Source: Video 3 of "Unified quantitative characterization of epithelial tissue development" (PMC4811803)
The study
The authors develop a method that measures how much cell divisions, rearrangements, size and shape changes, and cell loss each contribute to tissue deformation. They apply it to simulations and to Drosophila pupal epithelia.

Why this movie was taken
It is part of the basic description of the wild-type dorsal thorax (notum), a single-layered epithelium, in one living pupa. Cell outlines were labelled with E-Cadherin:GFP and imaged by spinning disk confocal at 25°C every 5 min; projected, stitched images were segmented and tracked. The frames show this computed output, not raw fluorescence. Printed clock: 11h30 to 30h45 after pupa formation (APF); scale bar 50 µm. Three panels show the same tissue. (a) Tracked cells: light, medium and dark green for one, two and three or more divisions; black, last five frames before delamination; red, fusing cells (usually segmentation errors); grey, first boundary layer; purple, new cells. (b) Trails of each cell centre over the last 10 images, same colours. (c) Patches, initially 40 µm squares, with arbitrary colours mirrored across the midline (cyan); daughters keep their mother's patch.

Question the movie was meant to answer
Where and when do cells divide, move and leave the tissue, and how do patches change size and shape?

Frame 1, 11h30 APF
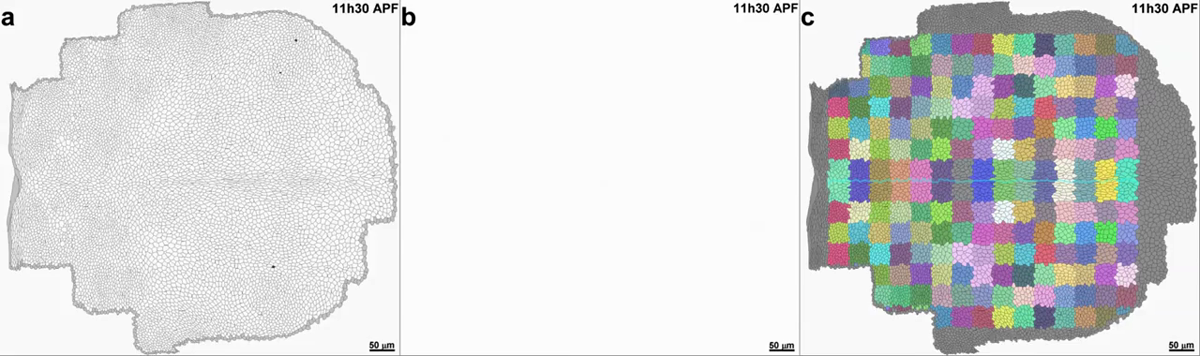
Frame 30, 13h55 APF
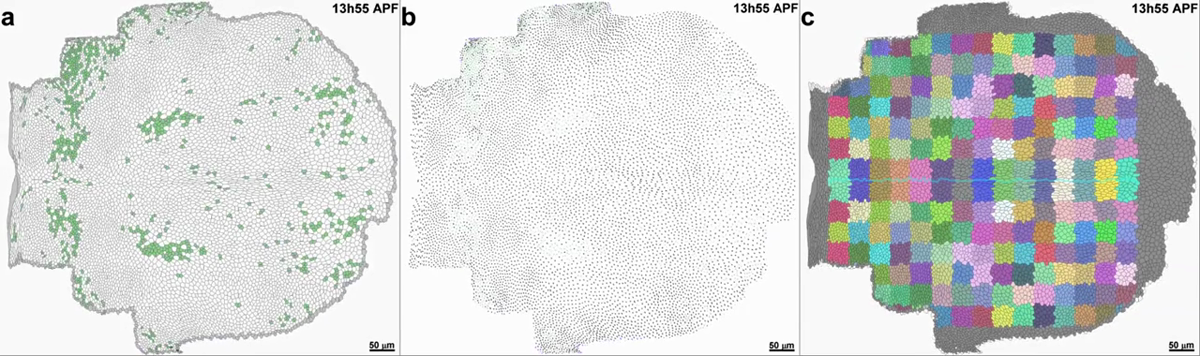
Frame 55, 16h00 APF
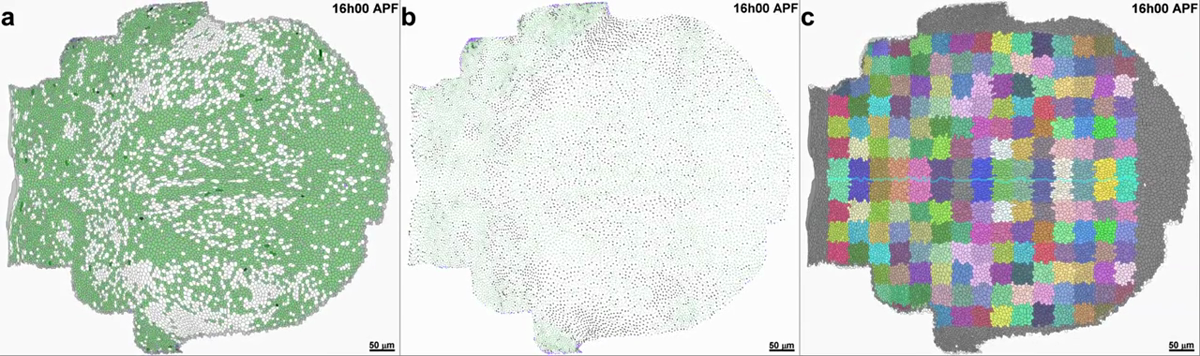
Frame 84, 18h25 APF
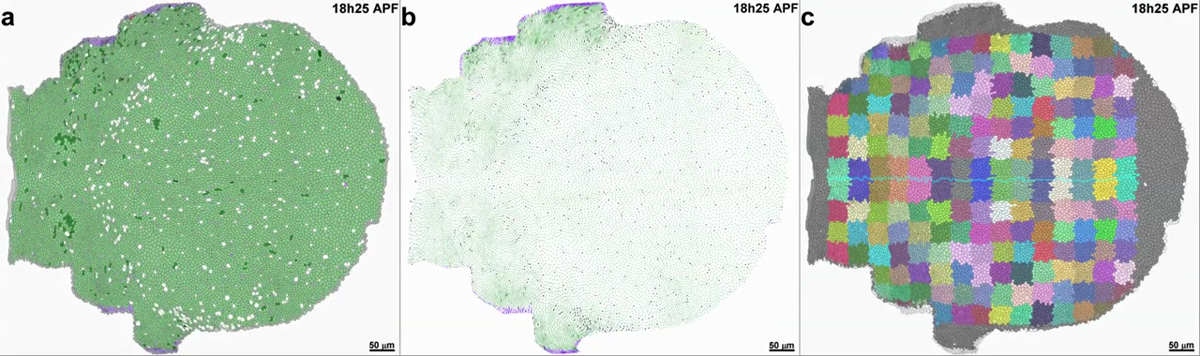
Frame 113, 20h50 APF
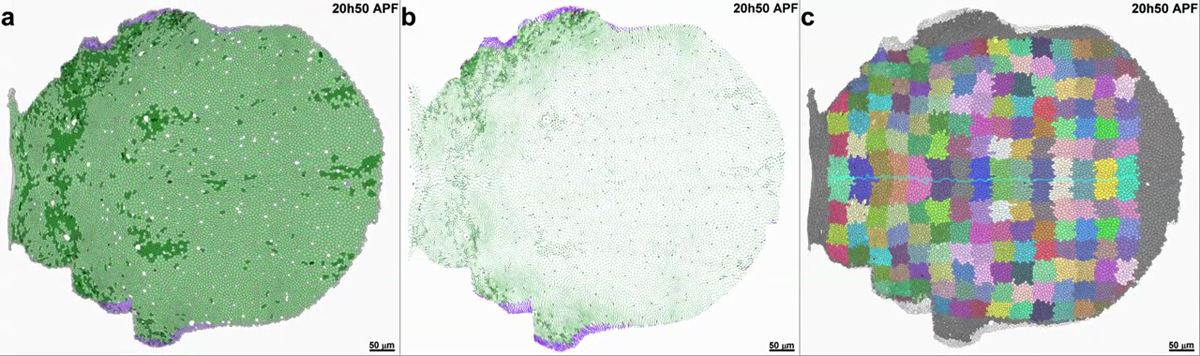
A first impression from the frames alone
A ring of early divisions encloses an island of delayed division centred on the future position of a scutellar macrochaete. Seen: in the leading posterior band, first-round cells form a ring around a compact undivided group, clearest on one side from about 12h35 to 14h15 and on both sides by 15h20-16h25. The islands are mostly converted by about 17h30. By eye, large undivided cells occupy the same places from about 18h05, and a few paler, larger cells lie near there at 11h30. Inference: the scutellar organ, or the positional state that specified it, may delay division of its neighbours by two to three hours while cells just outside divide first. The notes consider only that organs promote nearby division; here the first-round sign is opposite. Larger apices, Notch signalling from the organ or local String repression could each explain it.

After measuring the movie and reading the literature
Late-dividing cell islands beside two scutellar bristles
In one fly pupa, a small patch of skin cells next to each of the two lateral scutellar bristle organs (2 of 2) first divides two to three hours later than the cells around it, while none of the nine other large-bristle positions checked has such a patch; the cause was not tested.

What could not be tested comes first. There is no second pupa, no ablation and no proneural, String or cell-cycle marker here, so everything about cause is inference.

What is seen. In the early-dividing posterior band, two compact groups of cells stay undivided while cells around them divide. On a first-division-time map they rank first and fourth among late spots in the whole notum, +2.5 h and +1.9 h against a tissue SD of 0.47 h, at nearly equal distances from the midline. They divide at about 15.5-17 h, so this is delay and not arrest or missing labels. Two other spots, without mirror partners or an organ, are as strong as the bottom island, so strength alone does not single it out.

Where the organ is. Both lateral scutellar organs (2 of 2) adjoin an island; none of nine other macrochaete positions does. The organ is not at the centre: it lies 8-11 µm anterior of it. Video 1, a close-up of the top side, shows the organ in raw E-Cadherin. From 14h40 to 15h30, 71-76% of cells posterior to it are undivided against 19-26% anterior. Yet its surroundings as a whole were not late before 14h40. Video 1 is the same pupa, so it is no repeat.

What it means. An uneven ring around an island holds; 'centred on the organ' does not, nor does a rule that macrochaetes delay neighbours. Posterior dorsocentral organs lie in early tissue. A delay at one organ type favours a regional pre-pattern over a general organ signal, without excluding a local one. A posterior-late, anterior-early step also appears at dorsocentral organs, so one-sidedness is weak evidence. 'Larger apices' runs the wrong way: large cells divide early.

Context. The nearest opened paper, PMC4958321, finds that direct neighbours of microchaete precursors divide first through Notch and Cdc25; here the sign is opposite. Proneural partners can repress string in discs (PMC3961188), so a trace of a quiescent field is plausible, but Usui and Kimura's work on such clusters was not opened. 

Source paper. Opened Figs 1, 3, 6 and Fig. 3 supplement 1 do not show the delay; several time-averaged maps and Video 4 were left unopened. The movie displays it without comment.

Limits. One animal, post hoc organ choice, organ positions good to a few pixels, pixel fractions in Video 3. Next: first-division time by neighbour rank and direction in the authors' other hemi-nota, then ablation of the lateral scutellar organ before 11 h.

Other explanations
1. Signal from the organ (Notch or other) delays neighbours. For: 2 of 2 lateral scutellar organs adjoin an island; undivided fraction is about zero by 13-17 px. Against: 0 of 9 other organs show it; medial scutellar at most +0.37 h within 6 px; posterior dorsocentrals lie in EARLY tissue (-0.92, -0.68 h; 0-0.01 undivided at 0-9 px at frame 53); island off-centre; known microchaete Notch signalling hastens neighbours. The needed test, ablation or marker, cannot be run. About 25%.
2. Small apical cells divide late. For: large apices go with early division (Spearman -0.26 over the notum, -0.37 in the posterior band); island points are at the 26th percentile of the band, two medial ring points at the 94th-99th, but two anterior ring points only at the 63rd-69th. Opposite to the first reader's 'larger apices'. Against: modest correlation; size may be a readout. About 20%.
3. Random patchiness. For: ranks 2 and 3 are unmirrored and as strong as the bottom island; organ link is post hoc. Against: mirror positions at one organ class on both sides. Below 5%.
4. Colour-code or tracking artefact. Against: islands convert to green; Video 1 outlines agree. Below 3%.

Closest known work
NEAREST: PMC4958321 (Hunter et al. 2016; opened): notum division timing depends on proximity to microchaete SOPs through Notch and Cdc25. Same: local timing around sensory cells. Differs: direct neighbours divide FIRST, microchaete rows. Left as new: a late patch beside the lateral scutellar macrochaete, 2 of 2 sides of one pupa.
PMC3961188 (Andrade-Zapata and Baonza 2014; opened): Da represses string and arrests disc cells in G2; Sc expression in the wing-margin zone leads to loss of stg. Same: possible mechanism. Differs: larval disc, no pupal timing map.
PMC3368872 (posterior scutellar macrochaete endoreplication; opened): shaft and socket nuclei are 8C and 4C at 8 h APF, so that organ is formed before this movie. Differs: neighbour division not reported in the passages read; posterior, not lateral, organ.
Usui and Kimura 1992 (macrochaete mother cells from mitotically quiescent clusters in the wing disc): cited in PMC4958321 for macrochaete decisions in G2; title recalled, NOT opened. It could make the island a late trace of a known state.
PMC8933001 (SOP mitotic wave; abstract only). PMC2685642 and PMC4287480 (searched): nothing on neighbour division timing in the passages returned.

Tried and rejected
Frame-to-frame template matching locked onto whole pixels and was dropped. Blob following worked for the two lateral organs, but jumped for the bottom medial and postalar organs; those and the other organ positions were read by eye from checks. Watershed cells in Video 3 were too coarse, so pixel fractions were used. A first Video 1 segmentation failed (1 cell) and was fixed by upsampling (568 cells at frame 116). Video 1 was first taken for a second animal, then shown to be the same pupa. A general rule for macrochaetes was rejected (0 of 9 others). 'Centred on the organ' was rejected. Second-round delay: dark-green fraction is lower nearest the organ at frames 110-130, but that zone touches unscored organ cells and frames 90-100 are mixed: inconclusive.

